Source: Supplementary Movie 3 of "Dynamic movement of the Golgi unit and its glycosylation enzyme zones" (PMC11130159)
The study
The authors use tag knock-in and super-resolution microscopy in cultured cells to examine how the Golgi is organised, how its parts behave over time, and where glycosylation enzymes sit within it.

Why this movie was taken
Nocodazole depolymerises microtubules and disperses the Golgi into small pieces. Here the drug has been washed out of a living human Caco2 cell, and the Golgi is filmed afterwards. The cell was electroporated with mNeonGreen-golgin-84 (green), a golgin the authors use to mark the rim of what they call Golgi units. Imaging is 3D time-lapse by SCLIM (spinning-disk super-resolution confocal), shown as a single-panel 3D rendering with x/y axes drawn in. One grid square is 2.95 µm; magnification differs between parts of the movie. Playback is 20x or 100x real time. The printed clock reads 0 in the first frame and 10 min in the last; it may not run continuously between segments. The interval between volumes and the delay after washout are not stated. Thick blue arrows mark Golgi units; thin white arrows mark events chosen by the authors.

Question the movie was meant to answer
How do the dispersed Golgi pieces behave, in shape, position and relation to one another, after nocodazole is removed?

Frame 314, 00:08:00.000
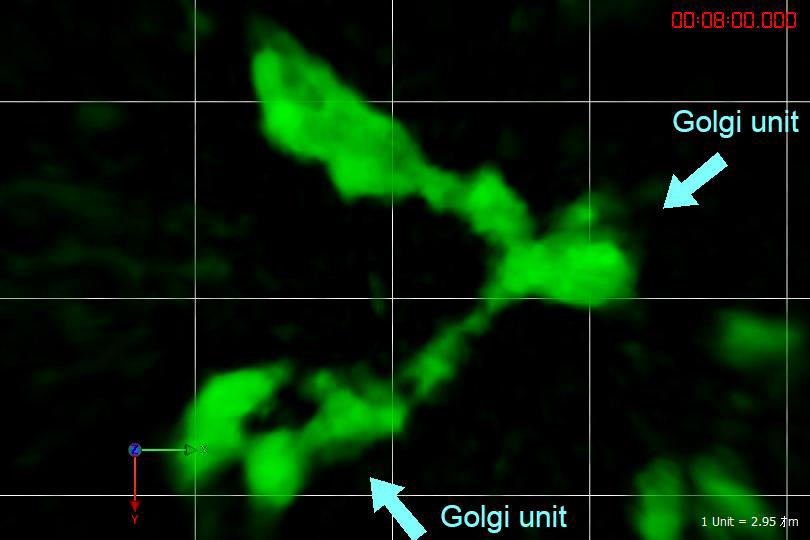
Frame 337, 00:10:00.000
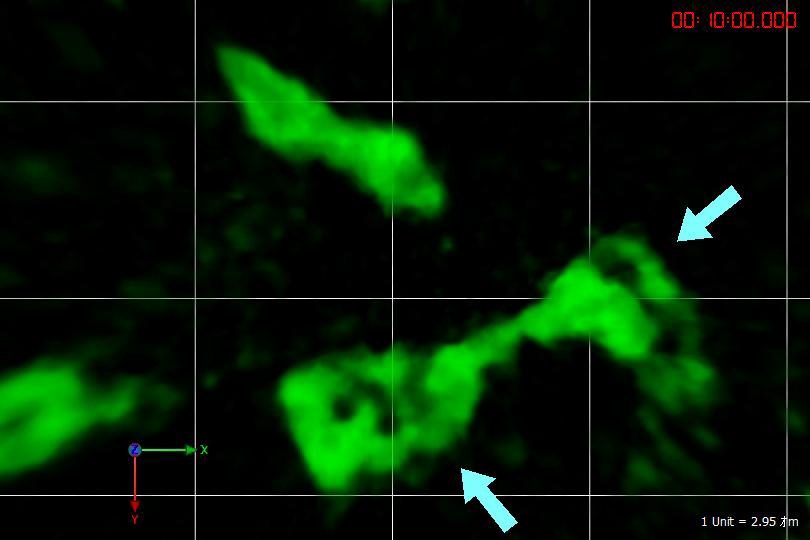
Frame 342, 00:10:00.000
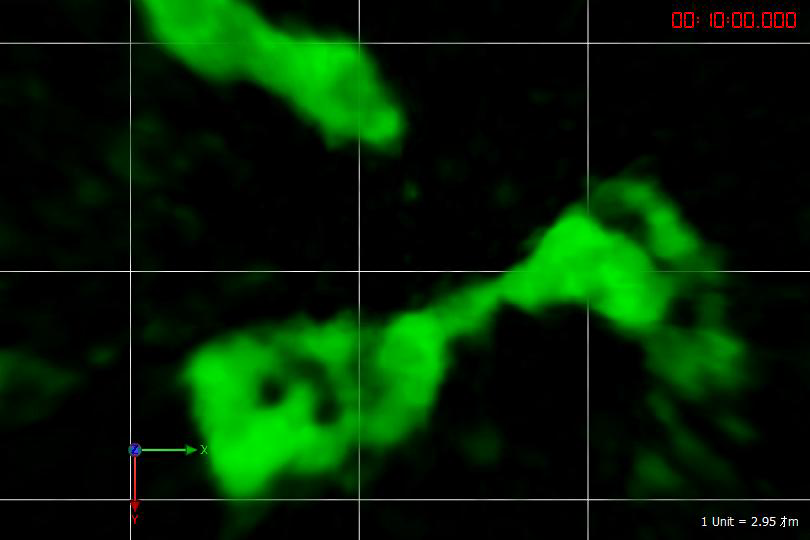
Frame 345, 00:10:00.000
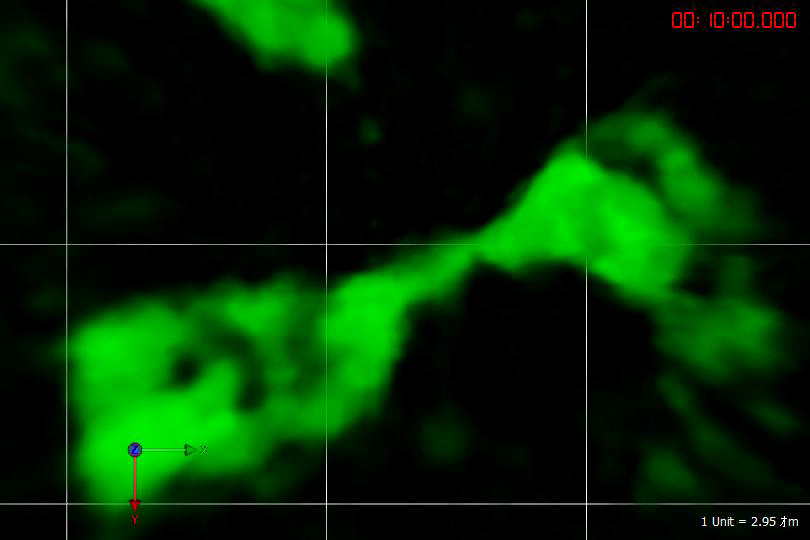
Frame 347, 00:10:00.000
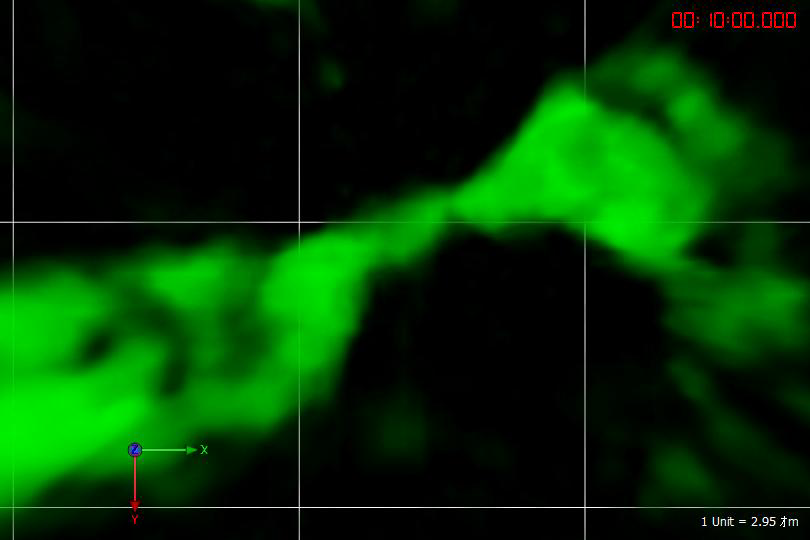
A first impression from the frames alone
Two links on one Golgi unit have opposite fates, and the older one breaks. Seen: from 8:00 the cup-shaped unit is linked to both neighbours. The ring link starts as a faint strand and thickens. The cluster link, formed earlier (6:50–7:00), thins, recovers, draws into a slim neck at 9:50 and is gone at 10:00. The tagged protein is the same at both junctions, so link age and golgin-84 presence do not predict survival. Inference: each junction may be stabilised locally (tethers, fusion, its own microtubule), or the unit may have limited membrane or tether and feed one link at the other's expense. The second idea predicts anticorrelated link intensities, which would be new and is testable in these data.

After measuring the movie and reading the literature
Linked Golgi pieces part, then touch again
In one cell rebuilding its Golgi after a microtubule drug was removed, one Golgi piece tied to two neighbours appeared to lose the older tie, but about 100 seconds later the parted pieces were in contact again in the rendered view, so the loss need not be lasting.

The tests that would settle this could not be run: raw volumes, many two-link units, and a microtubule or second membrane channel. What follows rests on one unit in one cell, plus one author-labelled event in Movie 8.

After nocodazole washout, a cup-shaped Golgi piece was tied to an elongated cluster, joined first, and to a ring, joined later. By 10:00 the older tie was lost in the top view and the younger one remained. The cluster link reads 71 at 9:50 and 5 at 10:00, while the ring link reads 135; two renderings of the same volumes agree (rho 0.95 and 0.98). Drift at that step is under 0.1 µm. Tilted views show a faint streak leaving the cluster tip, and spots lie in the gap, so a dim thread is not excluded.

The replay stops at 10:00, but the earlier low-zoom sequence continues. The gap varies between 0.7 and 2.8 µm, and at 11:40 cluster and pair form one connected object; at 12:00 an elongated body and a small ring lie apart. Before its loss the cluster link had weakened and recovered three times. I therefore read the loss as reversible, about 70% likely. Against this, rendered signal rose by about 30% at 11:40 before falling, and the field appeared to jump by about 1.1 µm at 11:20, so overlap or mistaken identity is possible.

The idea that the links compete predicts that one weakens as the other strengthens. While both exist (n=12) the correlation is +0.08, or +0.62 detrended. Over a wider window it is -0.30, or -0.41 for width (p 0.05), but that window includes the birth of one link and the loss of the other. Power was 0.70 for a strong negative relation and 0.34 for a moderate one. Competition is unsupported rather than disproved, and lasting local differences between links are untested.

In Movie 8, with endogenous golgin-84 and no washout, a ring is joined to a multi-link node at 0:00, apart at 1:00 and 2:00 and joined at 7:00. The paper says units frequently attach, detach, fuse and separate, and Fig. 5 shows examples. Its figure of the washout, Supplementary Fig. 5c, was not available to open. The nearest other work I opened models a 'breathing' ribbon with unequal links. What is left as new is small: two links of one unit followed together, once.

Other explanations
1. Competition for shared membrane or tether (about 7%). For: opposite slow trends (-3.6 and +5.9 units per volume) and negative correlations over the wider window (-0.30, width -0.41 with p 0.05). Against: +0.08 while both links exist and positive when detrended. That wider negative value is expected simply because one link forms as the other ends. Weak competition is not excluded.
2. Lasting difference between the links (a stable dimer and a weak bond, local tethers) (about 13%). For: a published model has unequal links (PMC9102599). Against: contact is renewed by 11:40. Not directly testable with one marker.
3. No real break: a dim thread persists at 10:00 (about 25%, overlaps the others). For: tilted-view streak and spots in the gap. Against: open at threshold 25 for 10 volumes.
4. The 11:40 rejoining is overlap in projection or another piece moving in (about 20%, overlaps the others). For: signal not conserved, field jumps at 11:20-11:30. Against: one elongated body persists at 12:00 and later.
5. Drift, bleaching or a splice makes the break: unlikely. Registration shift at 10:00 is under 5 px (0.1 µm), object brightness is steady (75th percentile 175-195), and both renderings agree.

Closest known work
Nearest: PMC11130159 (source, passages and Fig. 5 opened): same reversible attachment and detachment, including in knock-in cells. Left as new: only that two links of one unit were followed together, in one event.
PMC9102599 (passages read): 'breathing ribbon' with continuous linking and unlinking and unequal unbinding rates. It is modelling of endothelial cells fitted to granule and fragment sizes, not live neck imaging.
PMC9263219 (review, passages read): equilibrium of tubule formation and BARS-driven cleavage, citing live imaging of GRASP-coated tubules fusing to acceptor stacks. The cited primary paper was not read.
PMC6713163 (review, passages read): 'stable or transient tubular connections' between stacks.
PMC3605407: abstract opening only.

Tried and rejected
A minimum-cut measure crashed and was replaced by connection threshold and widest-path width. The first measure of the tilted 10:00 streak had a badly placed seed and is discarded; pixel values were printed instead. Searches on tug-of-war at Golgi links, kiss-and-run between stacks, and the Feinstein and Linstedt paper gave no closer match. Correlation p values are uncorrected, and successive volumes are not independent.

